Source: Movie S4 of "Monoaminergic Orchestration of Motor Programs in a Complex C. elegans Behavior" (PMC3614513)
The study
The authors study how Caenorhabditis elegans responds to gentle touch on the front of the body, and test what the neurotransmitter tyramine and one of its receptors, SER-2, do in that behaviour, using mutants, laser ablation of neurons, optogenetics and electrophysiology.

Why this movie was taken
It is the wild-type reference for the touch assay, to be compared with a separate movie of a ser-2 mutant. A single wild-type worm (the strain used is Bristol N2) is filmed on an agar plate; for this assay the authors used young adults on a thin lawn of OP50 bacteria, left at least 10 min to settle, at room temperature. Touch is given by hand with a fine eyebrow hair, probably the dark straight line crossing the first frame. Plain transmitted-light view, one panel, no fluorescent marker; grooves in the agar are probably worm tracks. No clock or scale bar is printed, and the frame rate for this assay is not stated. The head end and the ventral side are not labelled.

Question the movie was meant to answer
How do the movement, body posture and direction of travel of a wild-type worm change, if at all, after a gentle touch to its anterior?

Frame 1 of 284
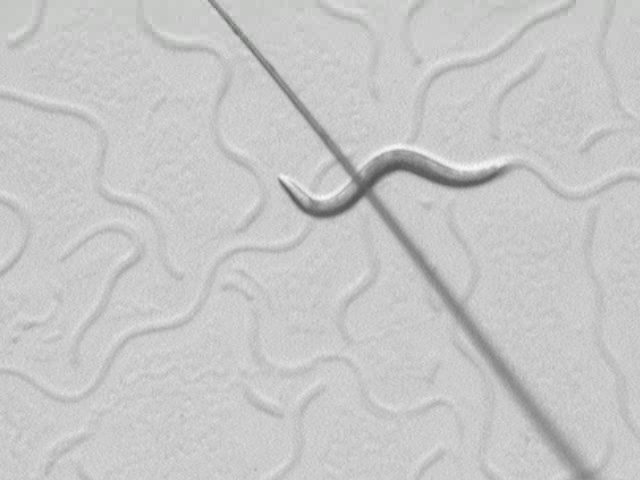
This is a single wild-type *C. elegans* crawling on its side, so the bends we see are dorsoventral. In such a worm, cholinergic motor neurons contract the muscle on one side while GABAergic D-type neurons relax the other, and the alternation travels along the body as a wave. B-type motor neurons drive forward crawling and A-type drive backward crawling, each under its own premotor interneurons.

Other work shows that gentle anterior touch opens MEC-4 channels in the ALM and AVM neurons, which shift control from the forward to the backward circuit. The tyraminergic RIM neurons join in, and tyramine is known to quiet head movements through the chloride channel LGC-55. The study asks what SER-2, a G protein-coupled tyramine receptor, adds; this animal supplies the normal response.

Here the worm holds a smooth crawling wave of shallow, alternating bends. The paler tapered end is probably the head, since a track joins smoothly onto the darker opposite end, as expected behind a forward-moving animal. The hair then crosses the anterior half, within the ALM/AVM receptive field. One frame cannot show whether the hair is pressing yet, or whether the worm is still advancing, so I take this as the forward-crawling posture at or near touch.

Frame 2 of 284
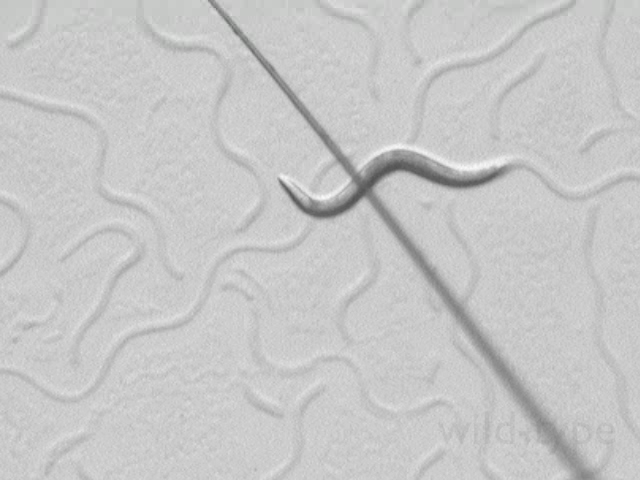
The worm has not measurably moved: its head, tail and every body bend lie where they were, and the hair still crosses the same part of the anterior half. This stillness should not be read as a touch-evoked pause, because a single frame step may be too short for crawling to show, and the opening image may simply be held while the "wild-type" caption fades in.

The interval therefore cannot tell us whether ALM and AVM have been activated, or whether the B-type forward circuit is still in control. The unchanged posture serves as the baseline. If the backward circuit takes over, the tail should begin to lead and the bends should travel from tail to head. If tyramine then quiets the head, as other work predicts, side-to-side head movement should drop as the worm backs up.

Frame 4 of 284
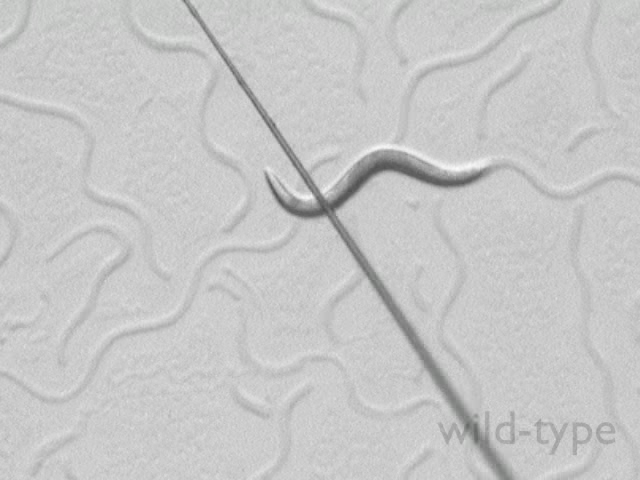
The worm is bending its head further into the anterior curve but has not begun to reverse. Measured against the agar tracks, which shift together as the plate or camera moves, the mid-body crest stays almost in place and the tail has not backed along its track. The head tip swings a little and the first bend tightens. This is probably ordinary head bending, driven by head motor neurons and neck muscle, so tyramine-dependent quieting of the head is not evident yet.

The hair now crosses nearer the head, still within the probable ALM/AVM field, and is in sharper focus. It may be coming down onto the cuticle, where a stroke could open MEC-4 channels, but no dent or recoil proves contact. Any signal to the backward circuit has yet to appear as movement. The body was unchanged until this latest step, which supports a held opening image rather than a pause.

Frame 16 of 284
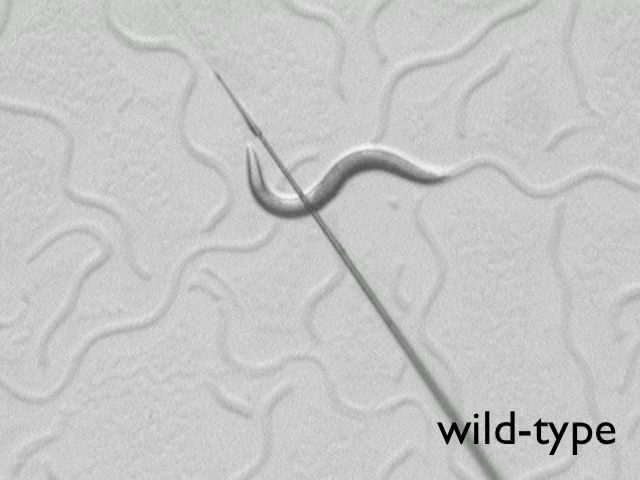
The worm is still crawling forward, so the B-type forward circuit probably still controls the body. Against the agar tracks, the pale end advances and the tail slides forward by about a tenth of a body length, uncovering fresh groove behind it. This movement confirms the pale end as the head. The mid-body crest stays fixed on the agar while the body slips through it, so each bend passes backward along the animal; the stationary crest noted in frame 4 is therefore no sign of a pause.

The anterior bend deepens as the head advances into its curve, and neck muscle on the inner side is probably contracting strongly. Tyramine-dependent head quieting would be expected only with reversal.

The hair is being drawn lengthwise across the anterior body, so a stroke is probably under way. If MEC-4 channels have opened in ALM and AVM, that signal has not yet turned into backward movement.

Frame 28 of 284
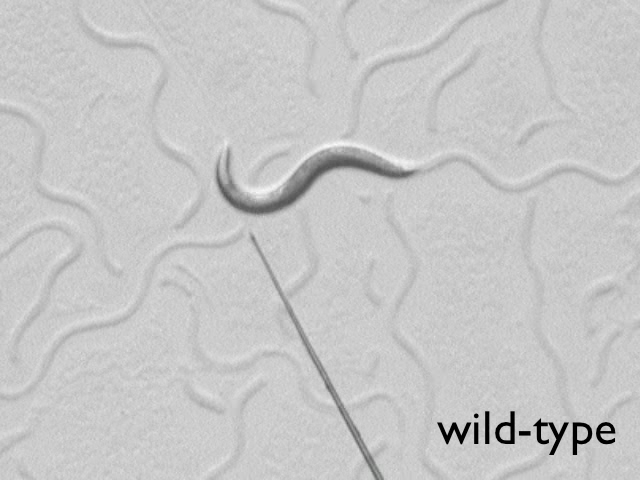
The worm has almost stopped advancing, although it has not yet begun to back up. Its tail slips forward along the track by only about a fiftieth of a body length, against roughly a tenth over the previous interval of equal length. Most of the apparent travel is the plate or camera shifting, since the agar grooves move with the animal.

The stall coincides with the hair being drawn over the head and clear of the body. While the hair lies along the head, the head seems to tilt outward, then curls back once released. This is the best sign of contact so far, though the overlapping hair hides the head tip, and a spontaneous head bend is possible.

In other work, ALM and AVM excite the backward circuit while inhibiting forward premotor interneurons. The loss of progress may therefore be the forward drive being shut down before A-type motor neurons take over, but a chance pause could look the same. The retained S-shaped posture shows no general loss of muscle tone.

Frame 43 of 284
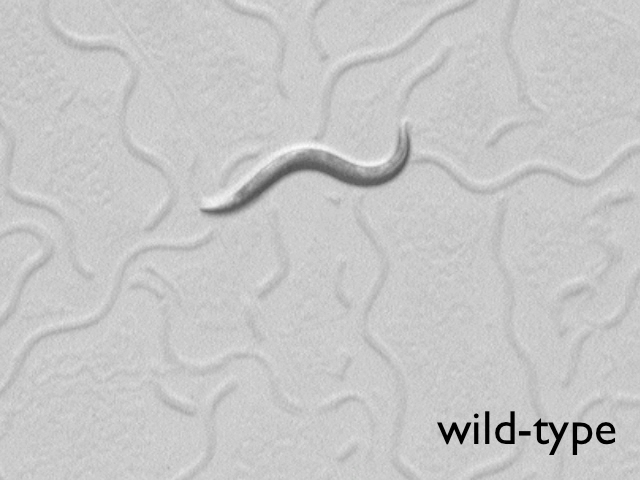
The worm is now backing up, so A-type motor neurons have probably taken over from the B-type forward circuit. The switch is abrupt: backing is already visible in the first new image after the hair clears the body (frame 32), and that step, about a tenth of a body length, is the largest of the interval. In all the tail leads by about a fifth of a body length, first along its old groove and then curling off it into a new, deeper bend. The mid-body crest stays nearly fixed on the agar while the body slides back through it, so bends now pass from tail to head, as predicted for the backward circuit.

Because the reversal appears as the hair withdraws, the earlier stall was more likely the switch in direction, although a coincidental spontaneous reversal cannot be excluded. A new image comes every fourth frame, so the delay after the hair clears is at most one image step; without the filming rate it cannot be put in seconds.

The curled head straightens without visibly swinging to the opposite side. Tyramine from RIM, acting through LGC-55, could be relaxing the neck muscles, but pulling the head out of the anterior bend would also straighten it. No turn in travel direction has begun yet.

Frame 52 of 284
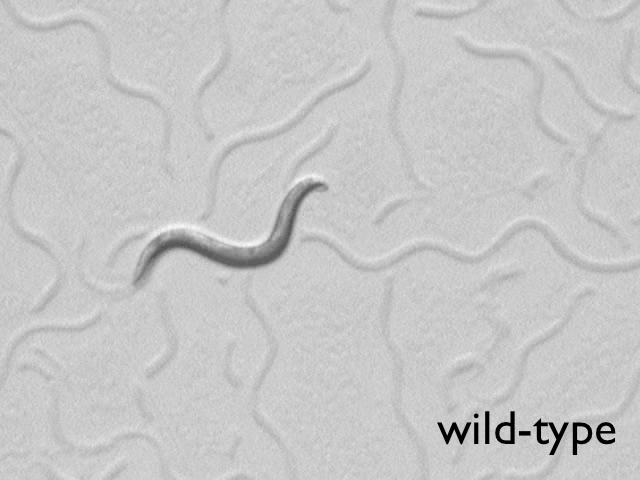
The worm keeps reversing, and its tail is now generating the next half of the backward wave. Relative to the agar grooves, the animal travels tail-first by about a further sixth of its body length. The tail, which had hooked off its old groove toward one side, straightens and then bends the opposite way. Posterior A-type motor neurons have probably switched excitation to the other muscle band, while D-type GABA neurons relax the opposing one. Farther forward, the bends stay nearly in place on the agar as the body slides through them, so this is a propagating wave and not passive recoil from the hair, which is already gone.

The head withdraws roughly along the path the body had occupied, leaving its curved groove empty, with no clear independent side-to-side sweep. That fits tyramine quieting the head through LGC-55, although a head simply drawn along behind the body could look similar. No deep turning bend has formed in the anterior body.

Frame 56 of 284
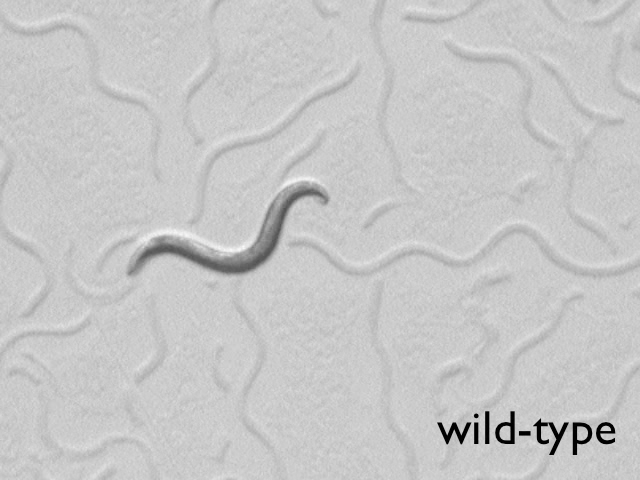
The backward circuit is still driving the worm. Against the agar grooves it slips tail-first by a further fifteenth or so of its body length, and its tail curls more tightly in the direction it had just begun to bend. Posterior A-type motor neurons are probably still exciting muscle on the inner side of that curl while D-type neurons relax the outer side. The trough and crest farther forward stay almost fixed on the agar as the body slides back through them, so each bend keeps passing toward the head.

The head is drawn back into the anterior crest, leaving more of its groove empty, and makes no sideways sweep of its own. This agrees with tyramine quieting the head but is too small a step to separate that from passive following. The anterior bend has not deepened, so no turn has begun. The images repeat before this single step, so the apparent stillness is not a pause.

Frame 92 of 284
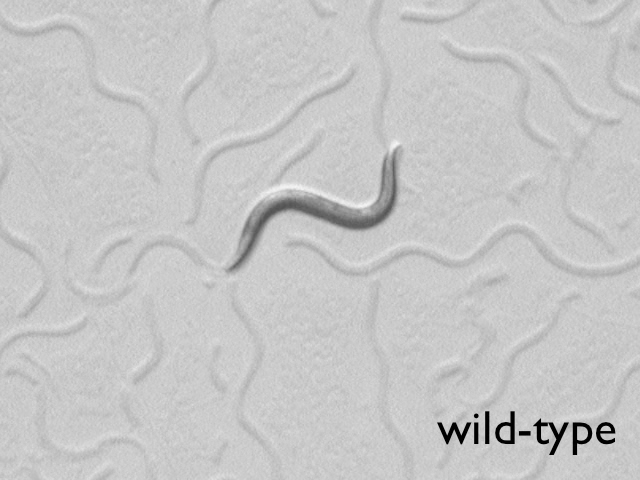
The backward circuit is sustaining a long reversal. The worm backs up by nearly half a body length, bringing the total to about one body length. Its tail uncurls, then bends deeply the other way, so posterior A-type motor neurons have probably handed excitation to the opposite muscle band while D-type neurons relax the first. The older trough and crest drift little on the agar. The head has now reached the site of that trough, so a half-wave has been added at the tail and another has run off at the head.

The head retraces the body's path, leaving a single smooth groove with no side sweeps. Over this distance, active head swings should have shown, which strengthens the case for tyramine quieting through LGC-55, although only a mutant comparison could prove it.

The deep bend is in the tail, and the head is nearly straight, so it is not a turn. In other work, longer reversals more often end in one.

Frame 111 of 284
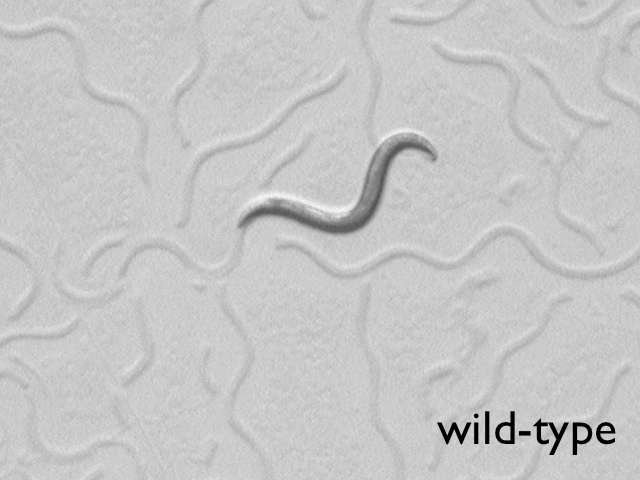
The backward circuit is still running well after the hair left, and it has started another half-cycle at the tail. Against the agar the worm backs up by about a further fifth of its body length. The tail tip, which pointed nearly straight out of the last deep bend, now curls over to the opposite side. Posterior A-type motor neurons have probably switched muscle bands again. The tail does this on agar without a groove to follow, so the rhythm comes from the animal itself. The older trough and crest drift only slightly as the body slides through them.

Lasting backward drive without continued touch is probably held by the AVA premotor interneurons, whose activity stays high throughout reversals in other work.

The head is drawn up into the crest ahead of it, and its bending matches the path the body already took. It leaves one clean groove with no side sweeps, still consistent with tyramine quieting. The strongest new bend is at the tail and the anterior body shows no deep fold, so the worm has not begun to turn.

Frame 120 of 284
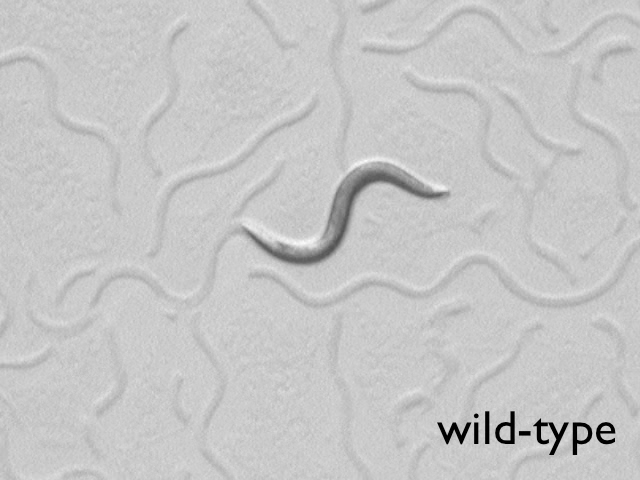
The backward circuit is still carrying the worm tail-first, and the wave has moved on by part of a cycle. Against the agar grooves, head and tail both slip back by about a seventh of a body length, while the crest behind mid-body stays where it was and the trough drifts only slightly. The tail, which had curled over this crest, extends past it and its tip begins to flick toward the opposite side. Posterior A-type motor neurons are probably starting to switch muscle bands again.

The head now sits where the most anterior crest was, so that bend has run off the front. The head uncurls along the body's earlier path, leaving one narrow groove without side sweeps. This continues the pattern expected if tyramine is relaxing neck muscle through LGC-55, but passive following is still possible. Both main bends are inherited from the wave and the anterior body shows no new fold, so no turn has started.

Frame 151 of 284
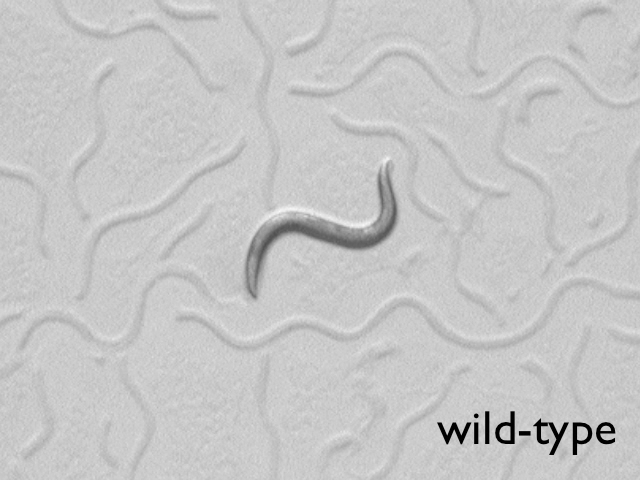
The backward circuit is still driving the worm and has completed another half-wave at the tail. Against the agar grooves, the animal backs up by roughly a third of a body length, taking the reversal past one and a half body lengths. The flick starting at the tail in frame 120 grows into a deep bend, so posterior A-type motor neurons have probably finished switching muscle bands while D-type neurons relax the opposite band. The tail then extends out of this bend as the body slides through it. The mid-body crest of frame 120 drifts only slightly and is now the anterior bend.

The head withdraws from its old trough and straightens, leaving one clean groove, so tyramine-dependent quieting of the head remains plausible. Late in the interval, the anterior bend becomes a little rounder than the path the body had followed. This could be simple sideways slip or the earliest hint of a turn, but the bend is not a fold and the tail still leads.

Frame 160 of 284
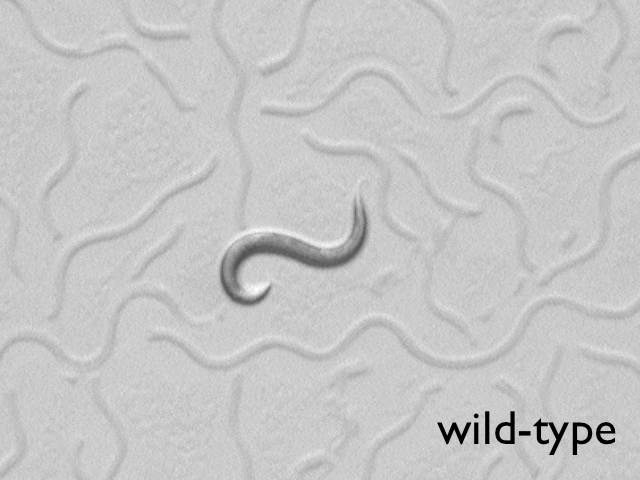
The worm has ended its reversal and is starting a sharp turn. The tail holds nearly still on the agar while the head tip curls inward on the concave side of the anterior bend. The curl spreads back and tightens until the head points toward the mid-body. In the final step the tail slips forward by about a fifteenth of a body length, exposing a short piece of fresh groove. B-type motor neurons are therefore probably regaining control.

The rounding seen at frame 151 now looks like the start of this turn. The head is leaving its old path, so its tyramine-dependent quieting has probably lifted.

In other work, such post-reversal turns are usually ventral, so the inner side is probably ventral. The curl begins in head and neck muscle, where GABA comes from RME neurons rather than VD. Tyramine acting through SER-2 lowers RME calcium during reversals and omega turns, and *ser-2* mutants make shallower head bends (PMC6062986); that release could deepen this first curl. As the bend moves into the body, weaker GABA from VD neurons could help in the same way. This movie can test neither. The head does not yet touch the body, so the omega shape is incomplete.

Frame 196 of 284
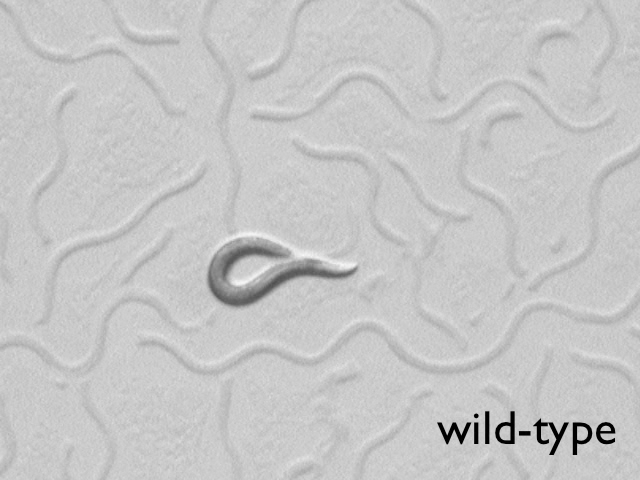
The worm completes a closed omega turn and is crawling forward out of it, roughly opposite to its original heading. The head tip closes onto the rear half of its own body, slides along it, draws level with the tail, then passes it. Meanwhile the tail slips forward by over a third of a body length, leaving its groove exposed. The deep loop stays nearly fixed on the agar while the body feeds through it, so the bend passes toward the tail. This strengthens the case that B-type motor neurons have regained control.

Sliding along the body may help steer the head back. Muscle on the inner, probably ventral, side must stay strongly shortened as the bend moves backward, consistent with weakened VD inhibition. Tyramine acting slowly through SER-2 could outlast the reversal and allow this, but the wild-type posture alone cannot show it. Beyond the loop, the anterior body bends the other way, so alternating undulation is probably returning.

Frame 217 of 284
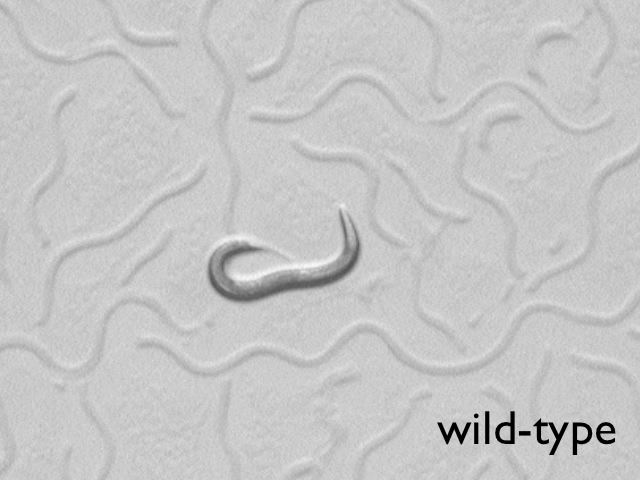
The worm crawls forward out of its omega turn and restarts the body wave from the head. The loop opens as the tail draws away from the body, moving about a sixth of a body length and probably exposing a thin groove. The loop itself stays almost fixed on the agar, so the deep bend is now passing through the posterior body, as expected if B-type motor neurons are in charge.

The head curls into a new bend of about a right angle, toward the same side as the omega bend, and that bend also stays in place as the body enters it. The opposite bend between them remains shallow, so alternation has returned unevenly. Head and neck motor neurons probably initiate this curl freely now that tyramine's quieting has lifted. Lingering weakness of GABA inhibition through SER-2, from RME neurons in the head or VD neurons farther back, could deepen it, but an ordinary half-cycle of undulation could look the same. The head points away from the exit direction for now, yet one head bend is not a change of course.

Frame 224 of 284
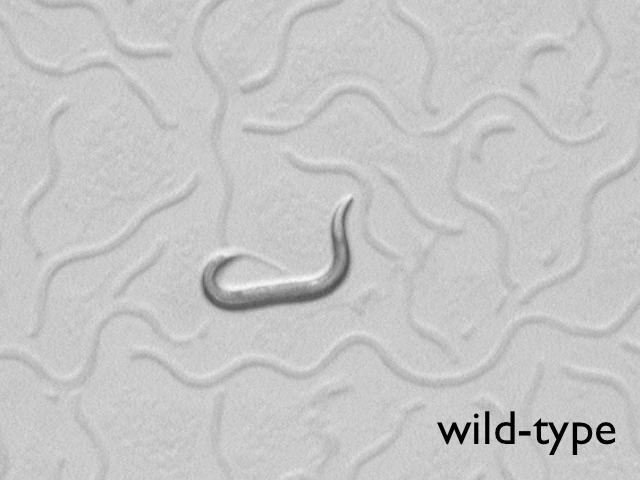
The worm keeps crawling forward and its head has begun the next half-cycle of undulation. Against the agar it advances by about a tenth of a body length, while the omega loop and the newer anterior bend stay in place as the body feeds through them. This again fits B-type motor neurons driving a head-to-tail wave. The thin line behind the tail lengthens as the tail withdraws, so it is indeed a groove.

The head first straightens as it leaves the anterior bend, then its tip bends toward the opposite, probably dorsal, side. Nerve-ring motor neurons such as RMD and SMD probably switch neck-muscle excitation, now free of tyramine's quieting.

This reversal of bending favours an ordinary half-cycle over the lingering GABA weakness considered at frame 217, although it does not exclude a weak residual effect. The mid-body remains nearly straight between two bends toward the same side, so regular alternation has returned only at the head.

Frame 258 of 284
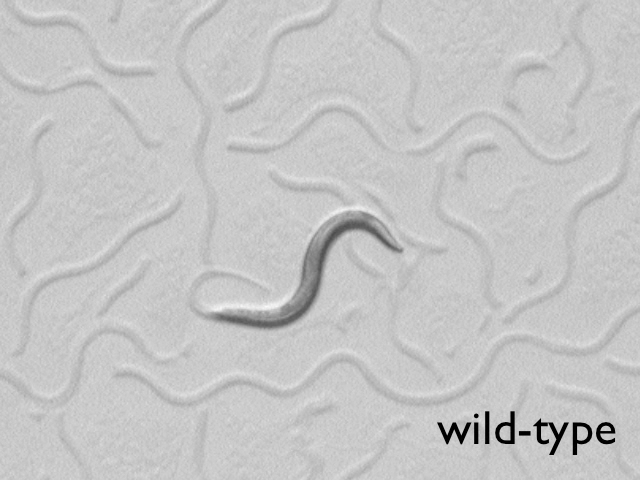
The worm leaves its omega turn completely and restores alternating undulation along the body. It advances by roughly a quarter of a body length. The tail slides around the loop and out of it, leaving a closed, teardrop-shaped groove, so the deep bend has run off the tail as B-type motor neurons drive a head-to-tail wave.

The head tip's small bend at frame 224 grows into a deep, probably dorsal curve that now occupies the anterior body. The earlier probable ventral bend becomes rounder and lies in the posterior half, with some slip on the agar. Excitation has therefore probably passed from head motor neurons to dorsal body muscle, while D-type neurons relax the opposite side. The dorsal bend, about 120°, is deeper than the ventral one, about 80°, which further weakens the idea of a lingering ventral bias, so any SER-2 effect on GABA neurons has probably faded.

Taken over these two half-cycles, the body travels steadily in about the direction in which it had been backing; the head's right-angle bend at frame 217 was part of the wave, not a change of course.

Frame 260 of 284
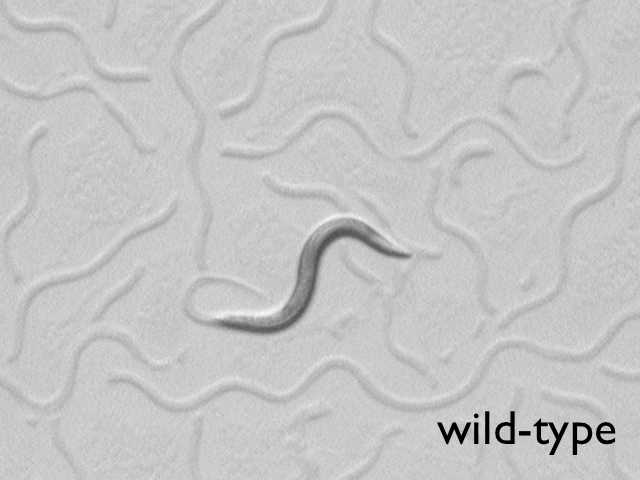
The worm keeps crawling forward and its head begins the next half-cycle, this time back toward the probable ventral side. Against the agar, the animal advances by about a twentieth of a body length, all in one step after a repeated image, while the dorsal crest and posterior ventral bend stay in place as the body slips through them. This is the head-to-tail wave expected with B-type motor neurons in control.

The head had been pointing down the far side of the dorsal curve, and its tip now flattens out of that curve with a slight opposite bend. RMD and SMD motor neurons are probably switching excitation from dorsal to ventral neck muscle, a second alternation since the omega turn that fits recovered rhythmic steering without tyramine's quieting. However, the head tip now lines up with an old groove, so the agar may be guiding part of this small bend.

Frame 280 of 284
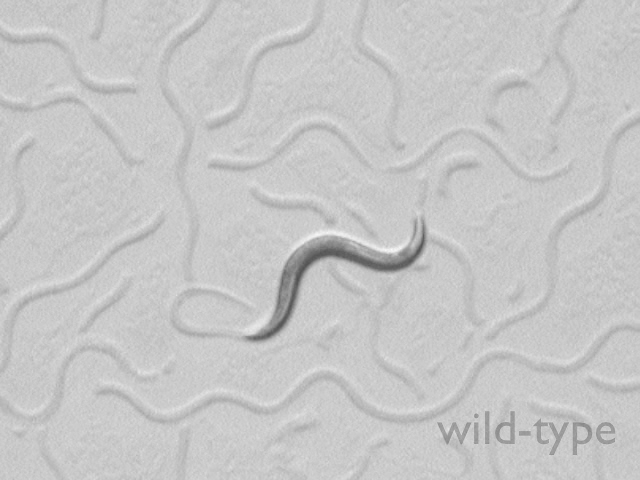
The worm carries its recovering forward wave through another half-cycle, and its head makes a full swing toward the probable ventral side. The animal advances by about a sixth of its body length while the dorsal crest stays almost fixed on the agar. The posterior ventral bend has nearly run off the tail as a new one forms at the head, so regular alternation, presumably under B-type motor neurons, has returned along the whole body.

The swing starts at the tip, and the bend then deepens to about a right angle in the anterior body. RMD and SMD neurons have probably switched neck muscle first, with ventral body muscle following. The head turns out of the old groove noted at frame 260, so the agar was not the main guide.

Such head movement contrasts with the quiet head during backing, as expected once tyramine signalling ends. The wild-type sequence after touch is thus a long reversal, a closed omega turn and forward crawling on a new course; SER-2's share still needs the mutant comparison.

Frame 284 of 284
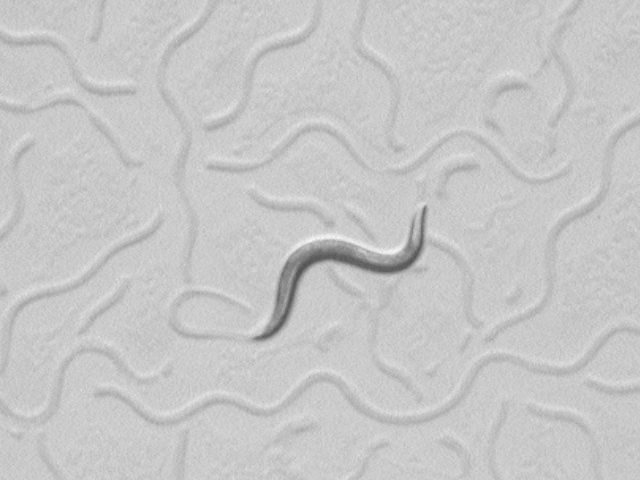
The worm is still crawling forward as the movie ends, and its head is starting the next half-cycle, toward the probable dorsal side. In a single step after repeated images, it advances by about a twentieth of a body length. The tail slips along its groove while the dorsal crest and anterior ventral bend stay nearly fixed on the agar, as expected if B-type motor neurons are driving the wave.

The head had curved inward with the ventral bend. It now straightens, and its tip tilts slightly outward. RMD and SMD neurons are probably shifting excitation back to dorsal neck muscle, continuing the alternation seen since frame 224. The tilt is small, and a faint old groove just ahead could influence it.

The animal therefore ends in ordinary forward undulation, with no second reversal or lasting ventral curl. Any tyramine effect on head or body muscle has probably worn off, although one animal without a *ser-2* comparison cannot show which receptor shaped the turn.

